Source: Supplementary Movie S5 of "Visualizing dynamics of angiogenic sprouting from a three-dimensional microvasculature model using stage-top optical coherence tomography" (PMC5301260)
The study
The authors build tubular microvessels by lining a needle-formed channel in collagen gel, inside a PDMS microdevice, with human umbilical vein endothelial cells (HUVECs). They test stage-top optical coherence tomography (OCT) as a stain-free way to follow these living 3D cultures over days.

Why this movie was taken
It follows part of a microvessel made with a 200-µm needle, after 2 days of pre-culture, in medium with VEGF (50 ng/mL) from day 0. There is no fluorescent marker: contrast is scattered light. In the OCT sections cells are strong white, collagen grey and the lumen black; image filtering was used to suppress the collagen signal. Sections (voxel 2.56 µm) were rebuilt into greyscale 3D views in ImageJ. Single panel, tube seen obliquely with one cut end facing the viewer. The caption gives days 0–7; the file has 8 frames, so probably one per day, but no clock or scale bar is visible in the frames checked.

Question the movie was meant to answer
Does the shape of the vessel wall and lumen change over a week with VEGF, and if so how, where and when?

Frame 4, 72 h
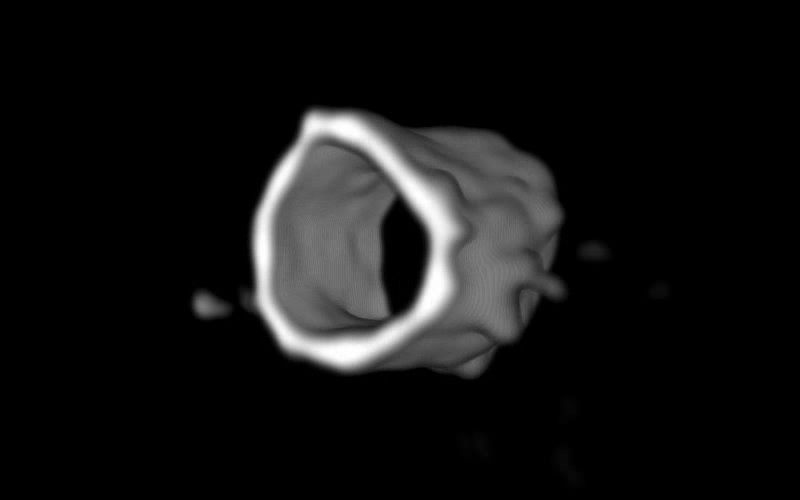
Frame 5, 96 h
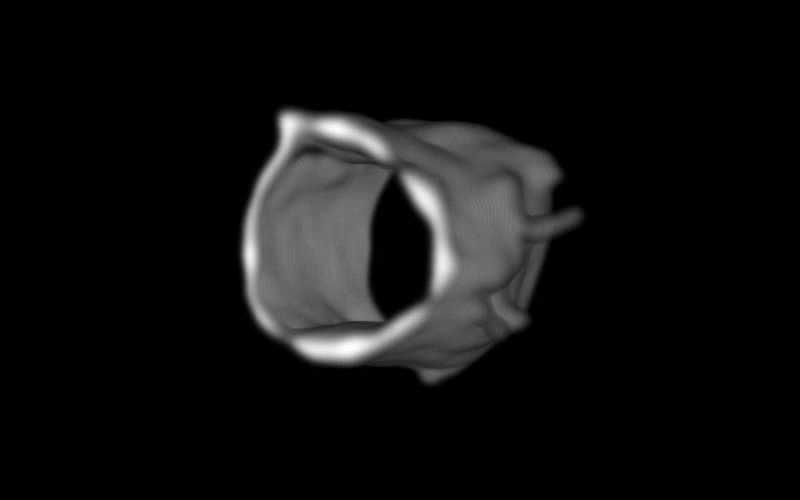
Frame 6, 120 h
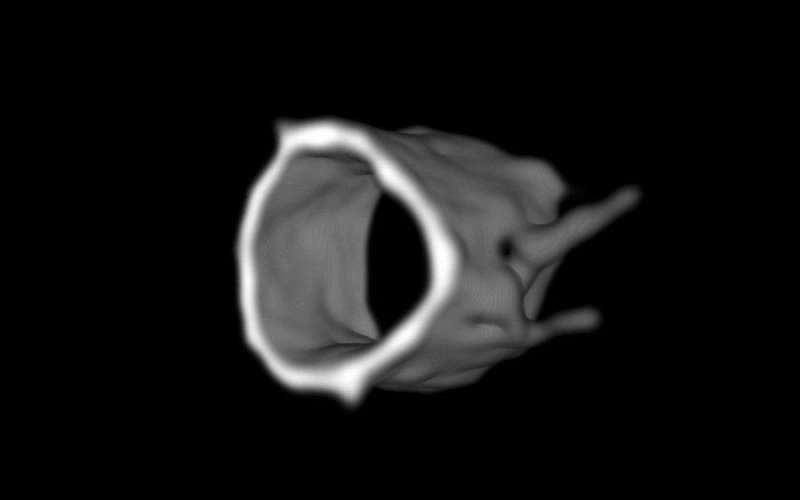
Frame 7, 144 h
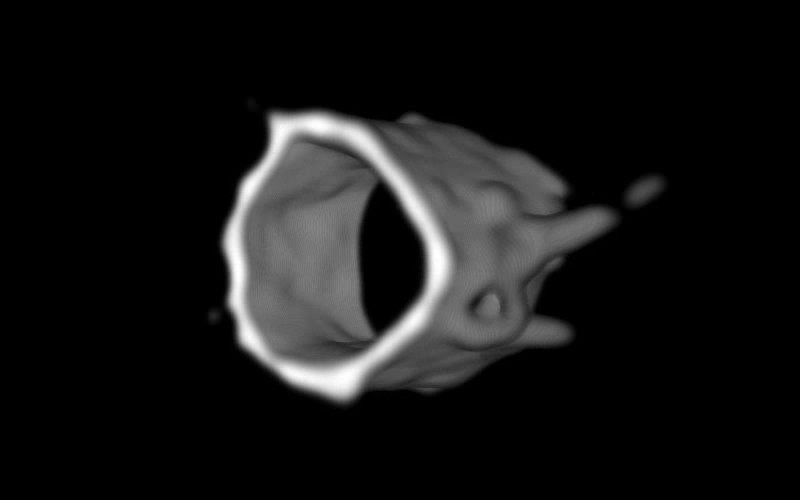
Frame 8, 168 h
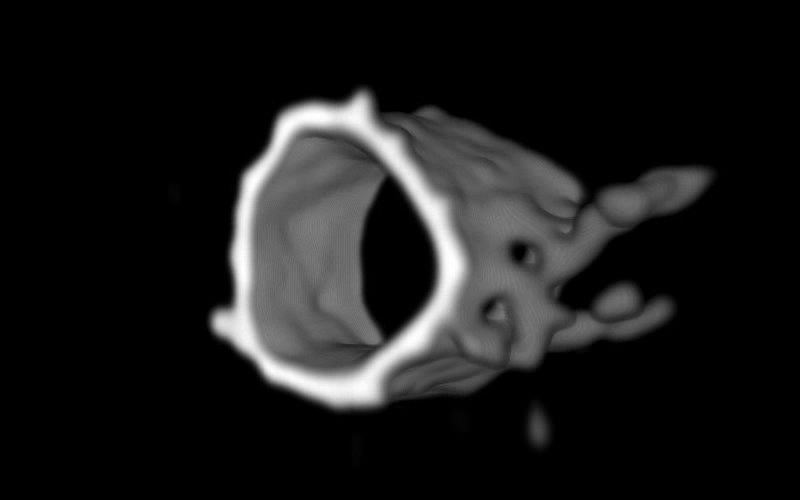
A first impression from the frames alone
A scatterer beside the opposite flank may recur at one site and later be joined to the wall as a knob. Frames: at 72 h separate scatterers lie just outside this flank, one nearly touching the wall. Nothing is seen there at 96 or 120 h. A faint spot lies at a similar position at 144 h, and a bright knob attached to the wall occupies about the same place at 168 h, after the wall has widened toward it. Inference: one object may persist and fall below detection on weak-signal days. It could be a leading cell on an undetected thin neck, a single cell that left the wall early, or debris reached by the expanding tube. If it is a cell, invasion on this side began days before a knob was visible. The match is in one oblique projection without confirmed registration.

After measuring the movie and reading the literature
Specks near vessel wall; one persisting object unproven
Bright specks appear beside one side of a lab-grown blood vessel on day 3 and day 6, and a knob sits on the wall at about the same angle on day 7, but nothing shows there on days 4 and 5 and the processed 3D picture cannot tell whether this is one object or a coincidence of stray signal and an ordinary late sprout.

What could not be tested comes first. Deciding whether these sightings are one object needs registration to the gel, depth along the tube, unthresholded sections and a cell label. None is available in this oblique rendered movie.

A human endothelial tube in collagen was scanned daily while VEGF made it widen and sprout. The sightings themselves are real: at one site, something is present in 3 of the 5 frames from 72 to 168 h. At 72 h a blob of about 30 by 25 um lies clear of the wall, with a wall stub pointing at it. At 96 and 120 h the site reads 0-1 grey levels. At 144 h a spot about 9 um wide, near the 10-um beam size, lies just off the wall. At 168 h a knob is firmly joined. All lie at 151-157 degrees. Figure 3A prints the blob and knob, and neither on day 5.

Identity is not shown. The ring centre jumps 20 pixels between two days, as large as the match. Volumes were filtered and binarised before rendering, so an empty site does not prove an empty gel, and a gap does not prove separation. The movie gives one control: at 144 h the tip of the clear long sprout is cut off completely, though no detached piece is listed on the days either side. In S4 a tip also looks separate at grey 20, but that gap closes at grey 17, unlike the blob's.

Day 3 is unusually speckled here (6 specks against 0 on days 2, 4 and 5) and in S1 (14 against 1 and 4), but S4 does not show this (1 on day 3, 10 on day 5) and S1 has 37 on day 7. Looser detection that day is therefore only a possibility. The blob is also the brightest of its day's six specks, which keeps a cell possible.

My reading (45%) is that spot and knob are one ordinary late sprout and the blob is separate. One persisting cell or thin sprout is possible (25%). Debris is less likely: it should not vanish for two days, and the wall moved only about half the way to it. In S1 and S4, 0 of 2 movies showed the sequence, with one weak speck recurrence in S1 and no registered count.

Sprouting from day 2 is in the source paper, and separate endothelial cells ahead of a parent channel are known. Only the persistence idea would be new, and it is untested.

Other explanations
1) One persisting leading cell or thin-necked sprout from day 3 (about 25%). For: blob, stub, spot and knob at 151-157 deg; false detachment occurs at one known sprout. Against: site reads 0-1 on 2 of 2 intervening days while sprouts elsewhere in the same frames are rendered; the match is no better than daily shift; depth unknown.
2) Three unrelated features, spot and knob included (about 15%). For: unregistered oblique view, post hoc choice. Against: 1-3% under the naive model.
3) Debris or gel inclusion met by the widening tube (about 10%). For: position in the frame changes by under 20 px. Against: absent on days 0-2 and 4-5; the wall edge moved from x 254 to 232 at y 280, only about half the way to the blob centre at 209.
4) A single cell that left and rejoined (about 5%). For: complete gap at 72 h. Against: a real sprout shows the same gap; no label. Counter-evidence kept: the S4 tip gap closes at grey 17, unlike the blob's, so not every such gap is total.
5) Repeated frames or codec (<1%): frames differ by 5.5-10.7 mean grey levels; Fig 3A shows the same blob and knob.

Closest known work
PMC5301260 (source, opened): prints the same blob and knob and describes ordinary sprouting from day 2; does not discuss persistence.
PMC5575316 (opened, passages), nearest for the biology: HUVECs leave a parent channel as single cells or as multicellular strands depending on matrix degradability. Same: separate cells ahead of a parent channel. Differs: labelled cells, synthetic gel, and the passages read report fixed time points. Left as new: only the idea of one object followed for days and met by the wall, which is untested here.
PMC7345655 (opened, passages): label-free optical coherence microscopy of HUVECs in collagen; single cells and gel deformation, no tube.
PMC6510881, PMC6594931 (not opened, abstracts only): perfused collagen sprouting; tip-cell overtaking and U-turns.

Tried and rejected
- Low-level search at 96 and 120 h: maximum 0-1. The same search finds specks of grey 6-15 elsewhere at 72, 144 and 168 h, so it works on the render, but the volume was binarised first, so it cannot show an empty gel.
- Gel-fixed registration: no fixed feature is rendered; the tube ring moves by up to 20 px.
- Looking for this segment in the S3 rotation to recover depth: no convincing match by eye.
- Angular coincidence model: post hoc, given little weight.
- Depth from brightness (knob white like the cut face, blob grey): the blob may simply be weaker, so not used.
- Not run: a systematic, registered speck-to-knob count in S1 and S4.

